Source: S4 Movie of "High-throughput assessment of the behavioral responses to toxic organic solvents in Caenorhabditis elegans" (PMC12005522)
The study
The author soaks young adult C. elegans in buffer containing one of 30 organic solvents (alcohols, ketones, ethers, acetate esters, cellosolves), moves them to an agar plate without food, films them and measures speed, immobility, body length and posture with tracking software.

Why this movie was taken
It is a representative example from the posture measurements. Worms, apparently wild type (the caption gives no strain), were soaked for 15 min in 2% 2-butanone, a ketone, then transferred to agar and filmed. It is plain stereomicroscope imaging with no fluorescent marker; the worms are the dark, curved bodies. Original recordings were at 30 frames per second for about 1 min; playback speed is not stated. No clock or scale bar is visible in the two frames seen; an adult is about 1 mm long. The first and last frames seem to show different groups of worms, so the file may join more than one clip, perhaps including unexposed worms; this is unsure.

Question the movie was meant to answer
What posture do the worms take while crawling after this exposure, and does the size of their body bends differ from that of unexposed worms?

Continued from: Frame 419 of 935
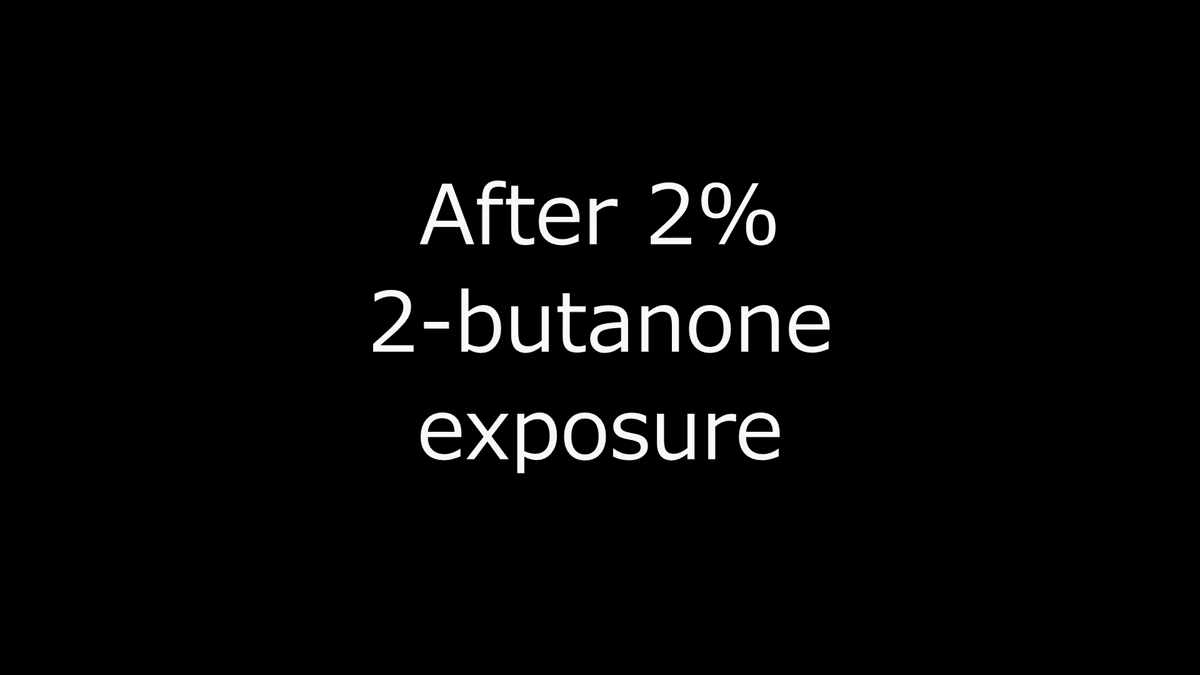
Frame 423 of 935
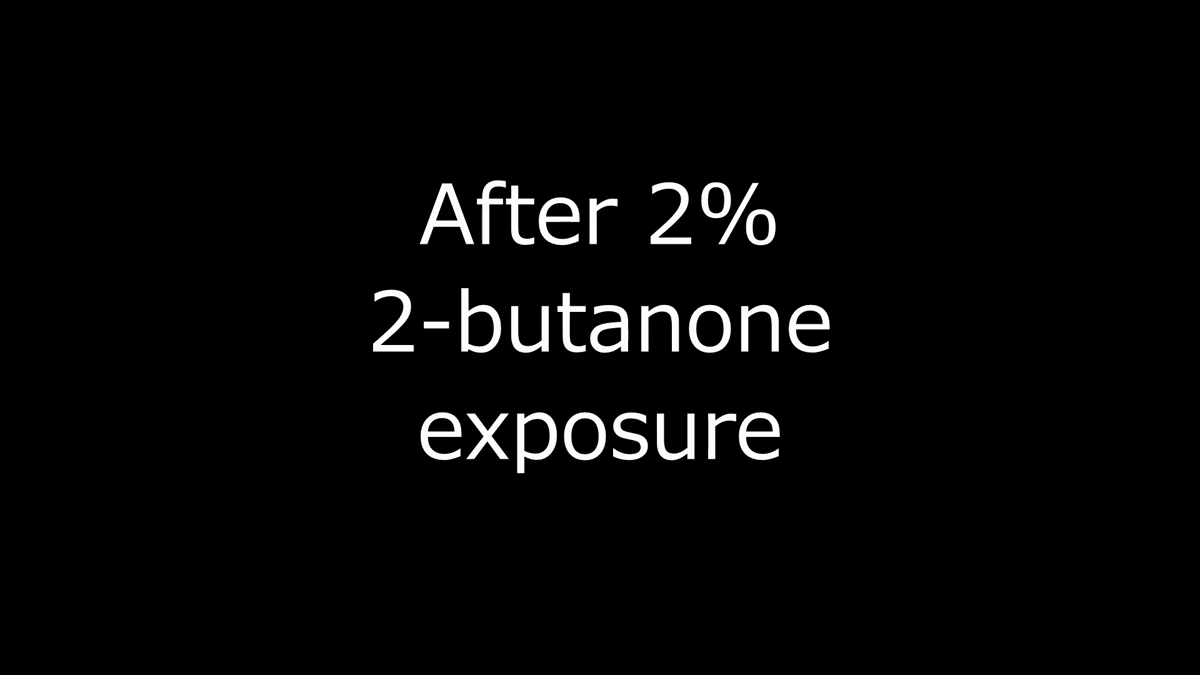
The worms are still out of view behind the unchanged "After 2% 2-butanone exposure" card, so these frames say nothing new about the motor circuit.

When the exposed adults appear, bend depth will need to be read together with progress. In the controls, a deep head hook turned out to be the start of a travelling bend, so a single deep curve meant little by itself. A lasting change in the crawling circuit should instead appear as midbody bends that are consistently deeper or shallower in worms that are advancing. If bends deepen but stay fixed on the agar as the body slides through, the tailward relay and grip are intact; if they slip or stall, coordination, muscle force or a surrounding fluid film could each be responsible.

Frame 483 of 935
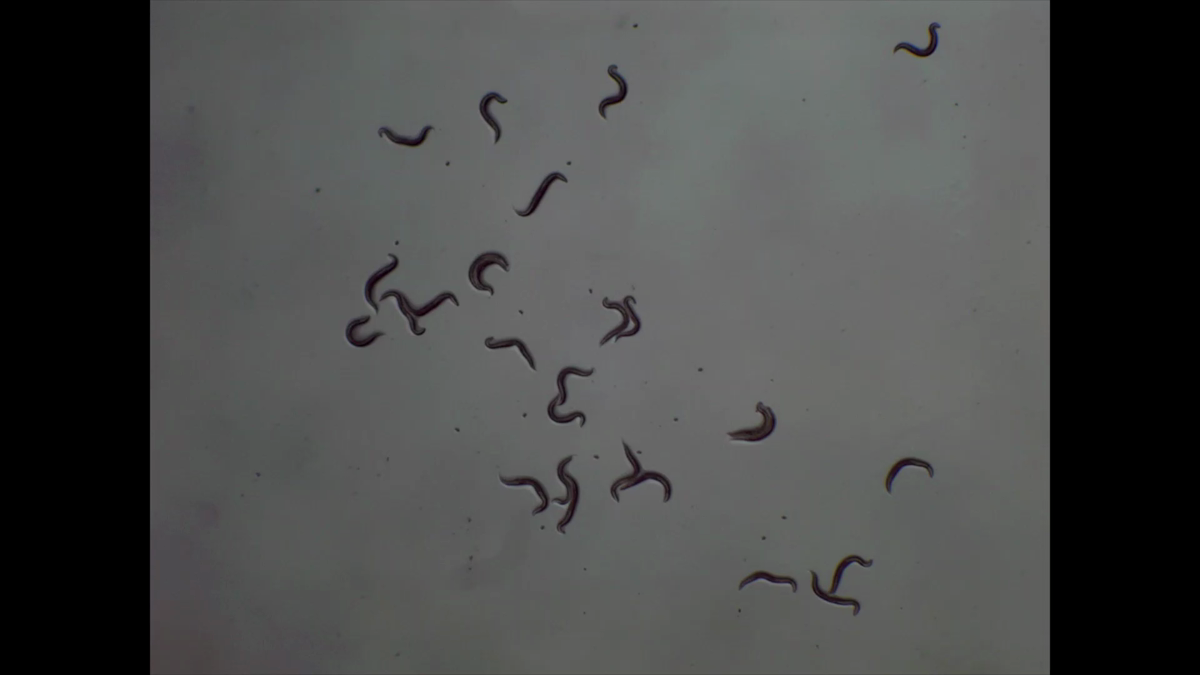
The exposed adults' body-wall muscles still hold strong curvature after the soak, so the ketone has not left this group flaccid. None of the roughly two dozen worms is rod-straight. Compared with the controls, more bodies are dominated by one deep bend: several free-lying adults form a C or hook, and one folds sharply at midbody between two nearly straight stretches. Others keep an ordinary S, some of it shallow, so the response is uneven. The bodies are also about 15% shorter and slightly thicker than the controls', as raised tone in muscle on both sides would produce, though a smaller batch of worms could look similar.

A deep, single-sided bend could come from excess cholinergic drive, altered stretch feedback or a wave caught mid-cycle; one still frame cannot separate these or show whether bends travel. It could also be a turn, since worms bend deeply when they reorient. The thickest C-shaped body has an inner contour, so it may be two nested adults, and touching pairs and groups are also poor evidence for bend depth. The free worms' progress will be the real test.

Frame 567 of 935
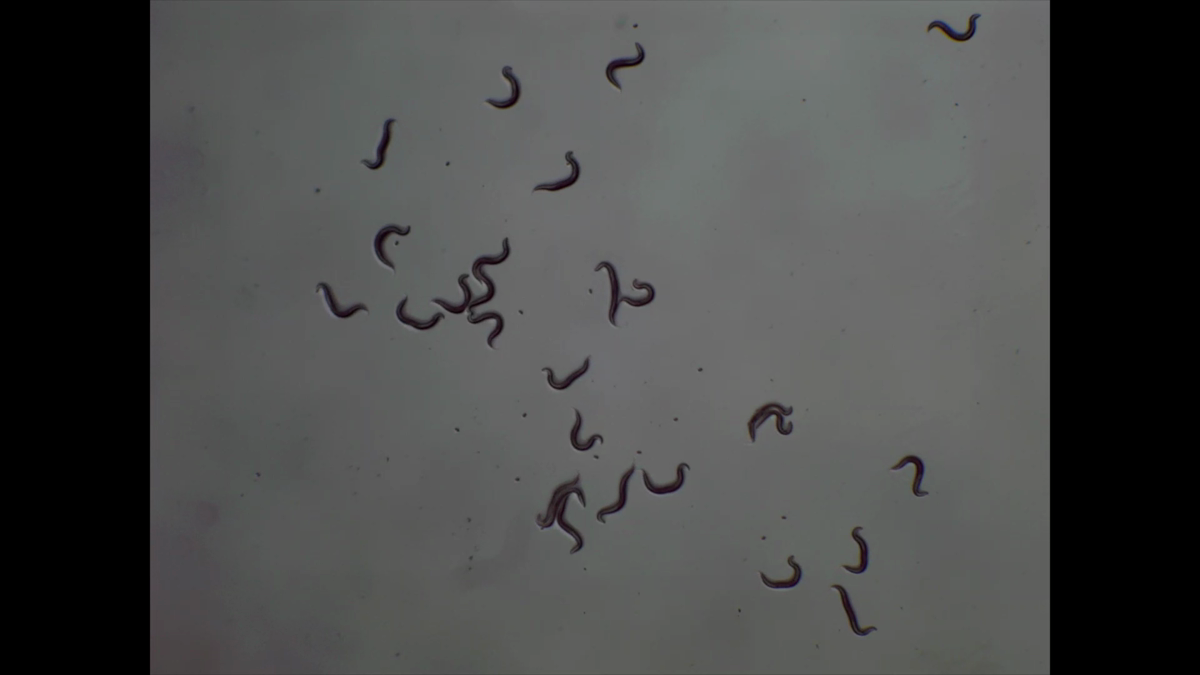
The exposed adults' motor circuit still produces and relays bends, so the deep curves are mostly travelling waves rather than fixed contractures. Near the top of the group, one adult's deep head hook becomes a midbody arch, then the head swings to the opposite side. The sharply folded adult loses its kink within a few dozen frames and crawls on in an S. Alternation and tailward coupling therefore survive the soak.

In worms lying free, one midbody bend now turns the body through about 125 degrees, twice the control value of about 65. The muscle is not bending more sharply at any point, however: peak curvature relative to body length is much as in controls, and the bend is bigger because it occupies over half the body instead of a third. The free worms typically gain about 0.4 body length in 84 frames, against nearly 0.6 in the controls, if the clips play at one speed. Excess cholinergic excitation or altered stretch feedback remain possible causes; turning explains some cases, such as the far-right adult pivoting through a tight C.

Two thick bodies now show two adults each, confirming the nested-worm suspicion and excluding them as evidence for bend depth.

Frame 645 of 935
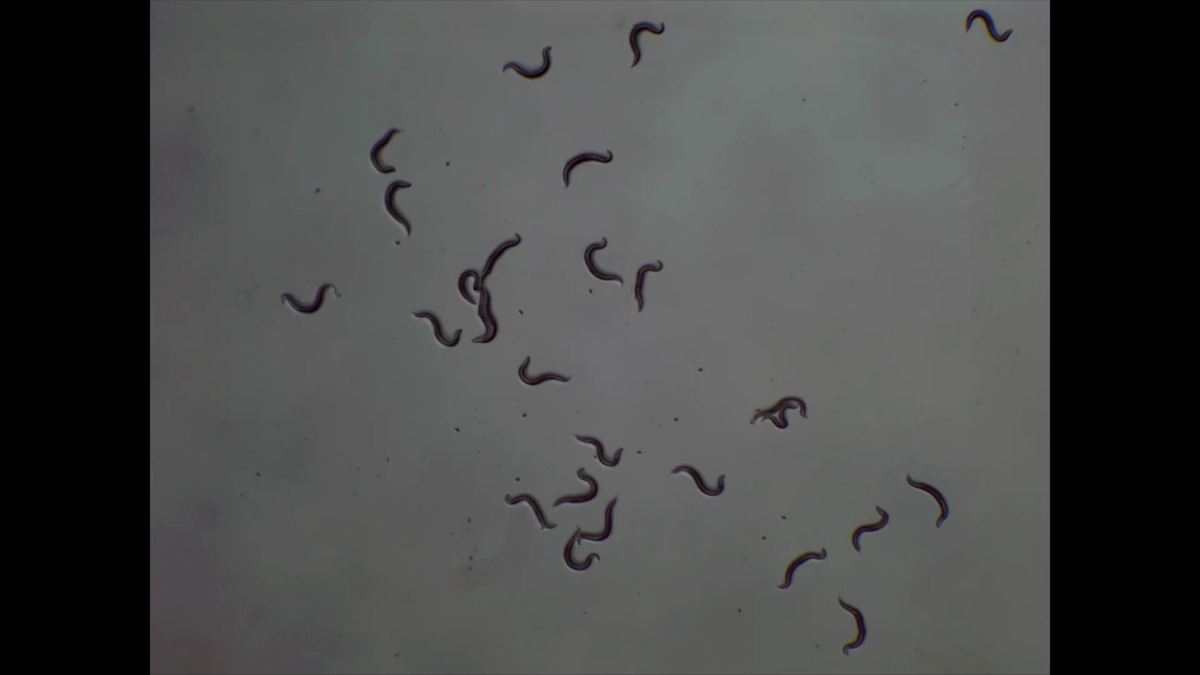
The motor circuit keeps rhythmic alternation intact while shaping deep bends: three freely crawling adults reverse their midbody curvature and then begin or complete a return in about 78 frames. The far-left worm goes from U to inverted U and back, and the one above it flips its C to the opposite side and back. Because curvature is deep on both sides, a contracture of one muscle side is unlikely, and turning no longer explains most of these bends.

The rhythm itself is slower. Exposed midbodies change side about every 50 frames, against about 31 in the controls, if both clips play at the same speed. Progress per wave does not depend on playback, and it has not shrunk: the far-left worm gains nearly half a body length in about one cycle, similar to a control. It slides about 0.7 body length along its own track to do so, because the deeper wave sends more of the path sideways.

The lower thick group resolves into three adults, so my count of two was low. The central touching pair separates without obvious backing, while the clump to its left stays entangled.

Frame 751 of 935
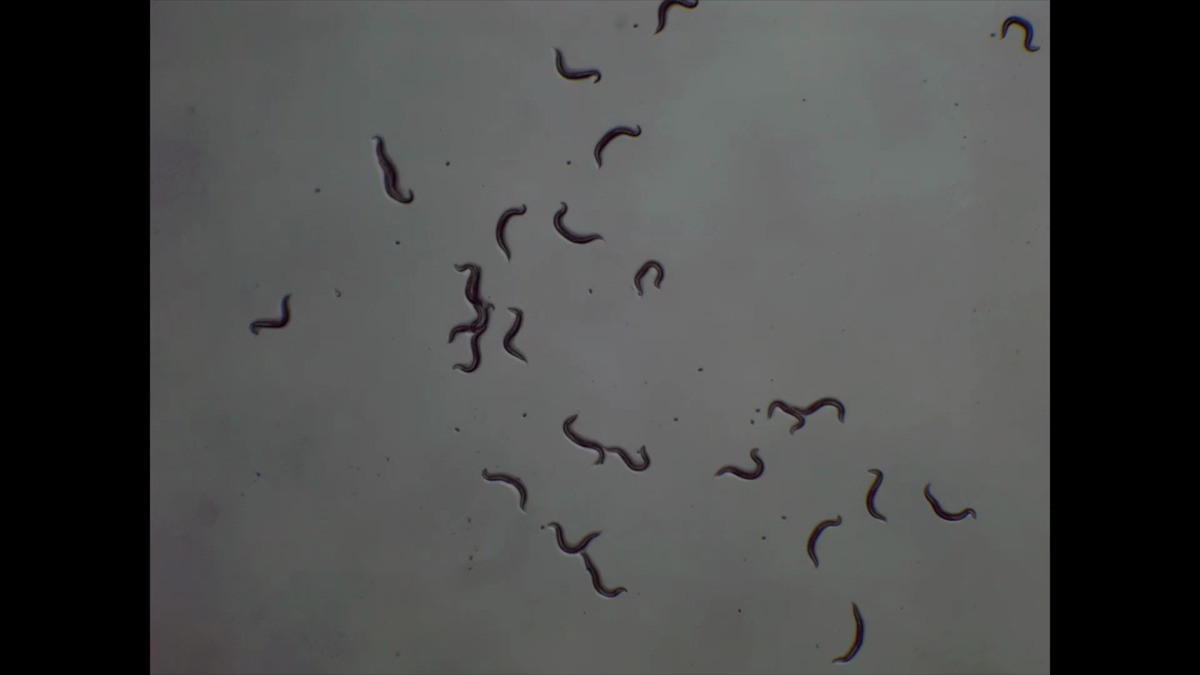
The exposed adults' motor circuit completes about one undulation cycle, so the deep bends persist as a repeating gait. One adult right of centre goes from U to arch and back to U, and the far-left and top-right worms also cycle. Each gains about half to two-thirds of a body length, no less per wave than a control, so a slower rhythm rather than a shorter stride holds these worms back.

In the upper-central adult, the body passes through a nearly straight phase between opposite C-shaped bends. The muscle therefore still relaxes locally within each cycle, although the bodies remain about 15% shorter than the controls', so a raised background tone is still possible. A single midbody bend occupies more than half the body, where control bends occupy a third: the ketone group carries less than one full wave. The bend is longer and no sharper, which points to the spatial relay, perhaps altered stretch feedback, more than to stronger local contraction.

Its right-hand neighbour curls into a tight U with almost no net advance, probably a turn, so it should not count toward crawling depth. Near the bottom right, some bends stay shallow. At upper left, two adults meet and align side by side, while the central clump releases one worm and gains another.

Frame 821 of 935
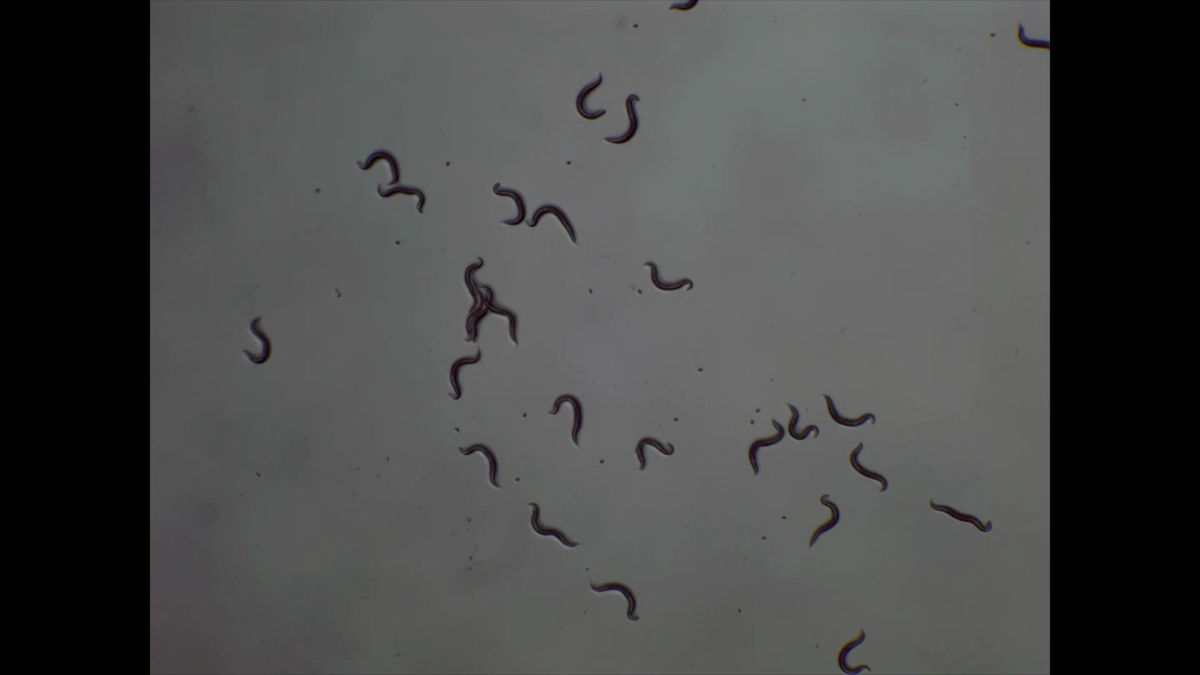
The exposed adults' motor circuit keeps relaying single, deep bends, switching many bodies between opposite C shapes once or twice in these 70 frames. The lowest adult reverses its C while gaining about a third of a body length, an ordinary advance for half a cycle of this long wave. The adult curled in a tight U also relays that bend: its arch moves to the tail, an opposite bend fills midbody and it crawls off. I excluded it as a probable turn, but it now looks more like a deep crawling bend.

The upper-central adult again straightens before arching the other way, so its muscle relaxes within each half cycle. The far-right lower adult is nearly straight by the end after only shallow bends, showing how uneven the response is. If the ketone raises excitation or alters stretch feedback, the effect probably varies between individuals.

The aligned upper-left pair slides apart, and several touching worms separate without clear backing. The clump loses its lowest adult while another works its front into it.

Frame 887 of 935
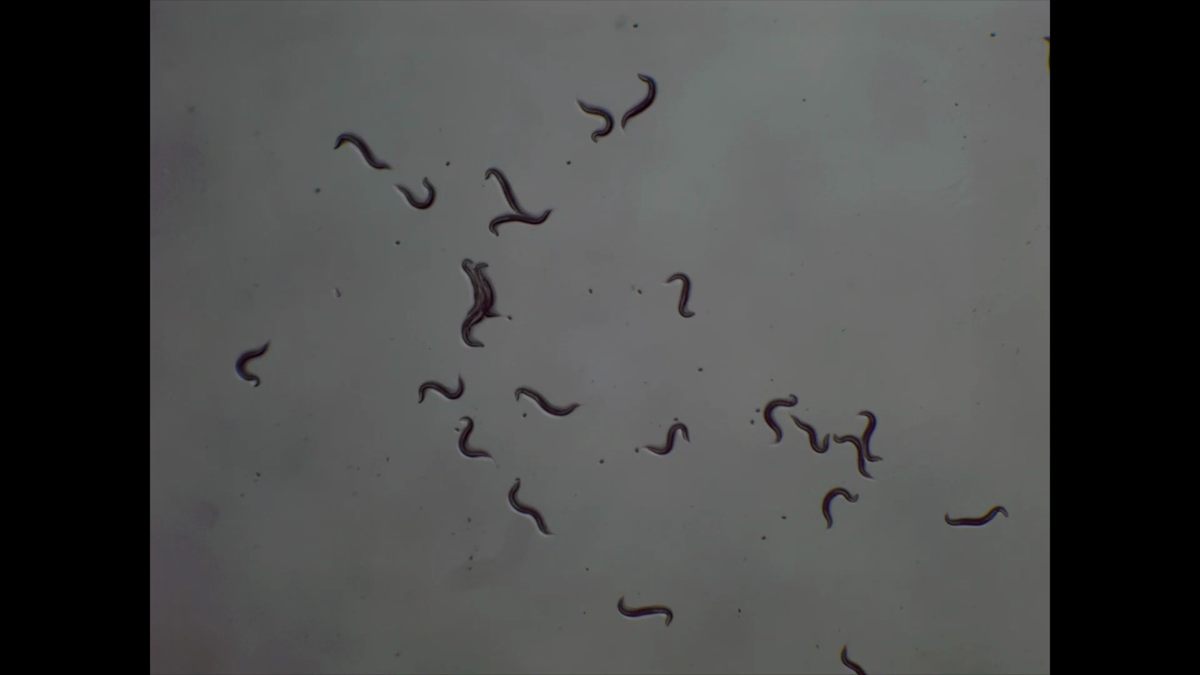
The exposed adults' motor circuit goes on alternating and relaying bends with no sign of failing. The far-left adult reverses its C and gains roughly a third of a body length, and the lowest adult passes from an arch to an opposite bend and then a gentle S.

Bend depth also varies within one worm: the central hooked adult curls into a tight inverted U, the bend runs off at the tail, and the worm crawls on in a long, shallow wave. The far-right lower adult, nearly straight before, takes up a broad arc and then a shallow S. I earlier read its straightness as individual variation in the response, but part of it was a passing phase. Deep bends are therefore probably a bias in the circuit's output, with gentler waves still possible.

In the clump, the side-lying adult slides in until its body lies parallel and little more than its tail tip protrudes, probably through crawling plus capillary attraction. At the right, two adults come into contact and cross without obvious backing.

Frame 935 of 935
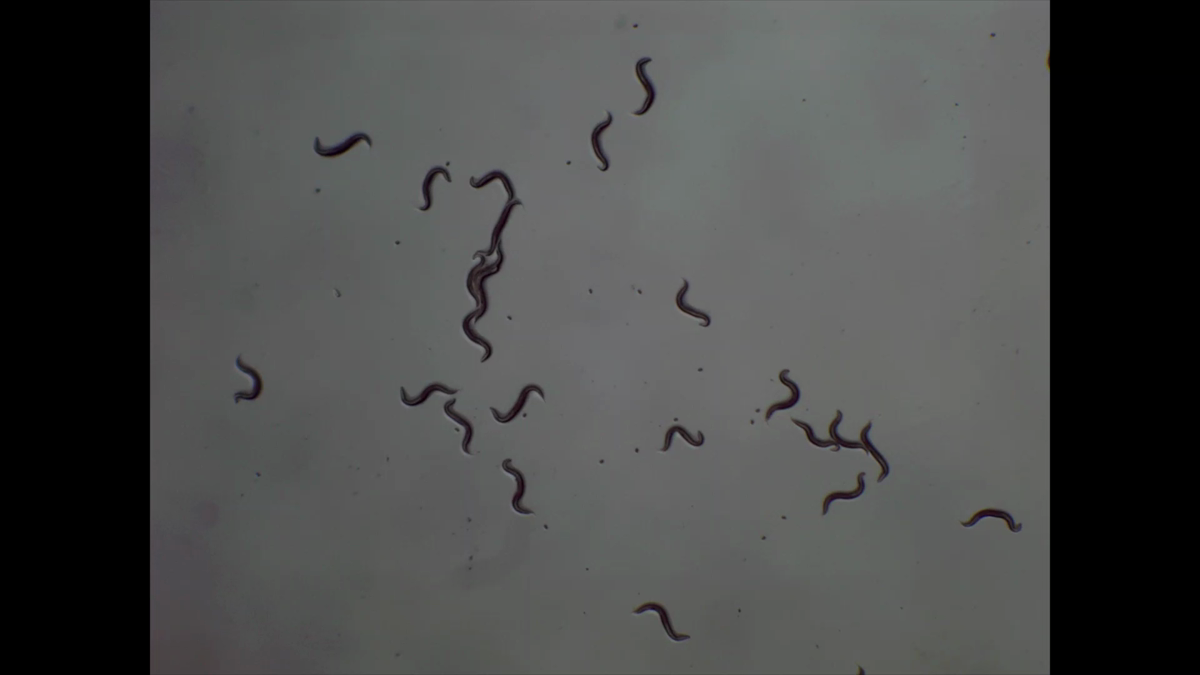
The exposed adults' motor circuit still reverses and relays bends to the end of the clip. The far-left adult and the U-curled one near the upper left each flip to the opposite curve in 48 frames, the former gaining about a third of a body length. The central adult that had relaxed into a shallow wave deepens its head bend, passes it back as a midbody arch and ends in an S. This supports a bias toward deep bends.

If both clips play at the same speed, this rhythm is slower than the controls': a full cycle has taken roughly 100 frames here against about 60. Each wave still carries a worm at least as far relative to its length, so slower alternation and a more winding path, not a shorter stride, limit progress.

The clump bends as one and lengthens as its worms slide apart, while the lower adult of the nearby pair crawls into it, so contact governs their shapes.

The tightest folds have become rarer since the clip began, but bends still occupy over half the body and bodies remain short, so no group-wide recovery shows. Bends are bigger after 2-butanone than in the labelled controls, with relay intact; altered excitation or stretch feedback remains untested.

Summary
*C. elegans* crawls by passing alternating dorsal and ventral muscle bends from head to tail. In other work, cholinergic motor neurons contract one side, GABAergic neurons relax the other, and stretch-sensitive coupling relays the bend.

A card labels the first clip "Control" (card to frame 89, worms 91–391). These adults held shallow S-shapes of about one and a half waves. Head bends became midbody arches that stayed nearly fixed on the agar (163–205), a full cycle took about 62 frames, and many worms crawled out of view by 391.

A second card (397–481) introduced worms "After 2% 2-butanone exposure". From 483 to 935, many formed one deep C or hook. These bends were not contractures: they travelled tailward, reversed sides and sometimes passed through a straight phase (567–821). A cycle took about 97 frames, if playback is the same. Each cycle carried a worm about 0.56 body length, no less than the controls' 0.45, but along a more winding path (0.80 against 0.52). Bodies were about 15% shorter. Depth varied between and within worms, and the tightest folds became rarer after 567 without a return to control shape. The solvent therefore probably altered wave shape and rhythm while sparing alternation and relay.

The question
Answered for this pair of clips. After 2-butanone, worms crawl with bigger bends: a midbody bend turns the body through about 114 degrees against 64 in the labelled controls, and end-to-end distance falls from 0.88 to 0.76 of body length (compare 91 and 355 with 483 and 645). The bend is longer, not sharper: it spans about 55% of the body instead of 32%, with similar peak midbody curvature relative to body length. The difference appears in freely crawling adults and on both body sides, so turning, contact or one-sided contracture does not easily explain it. Some exposed worms keep shallow bends.

In the study's companion movies, 2% tetrahydrofuran also deepened bends and 3% isopropanol flattened them, so this is not a general result of soaking. One plate per condition is shown and the controls' soak is not stated. Firm support needs matched, buffer-soaked replicates. The movie cannot identify the neural or muscular cause.

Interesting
1. Exposed bodies carry less than one wave (wavelength above one body length, against 0.65 in controls). Swimming worms also use long waves, but with faster rhythm and lower curvature (PMC4277086), so this slow, equally curved gait is not simply swimming carried onto agar. Altered stretch feedback could lengthen the wave. Confidence: high for the shape, low for the cause. Test: measure curvature along the body in wild-type and proprioception mutants, with motor-neuron and muscle calcium.

2. Rhythm slows by about a third while net progress per wave is kept, so net speed falls by about a quarter in body lengths. Confidence: moderate; 16 control and 17 exposed tracks agree, but equal playback speed is assumed. Test: repeat at a stated frame rate, including washout.

3. Bodies are shorter and slightly thicker after exposure, as raised muscle tone would produce. Batch differences in worm size could mimic it. Confidence: moderate for the size, low for the cause. Test: measure the same worms before and after soaking, with and without blocking acetylcholine receptors.

4. Exposed worms remain in view and one clump persists to 935, while controls disperse. Slower, winding crawling, capillary attraction or altered contact responses could contribute. Confidence: low; starting positions differ. Test: film single and grouped worms at controlled moisture, with touch assays.

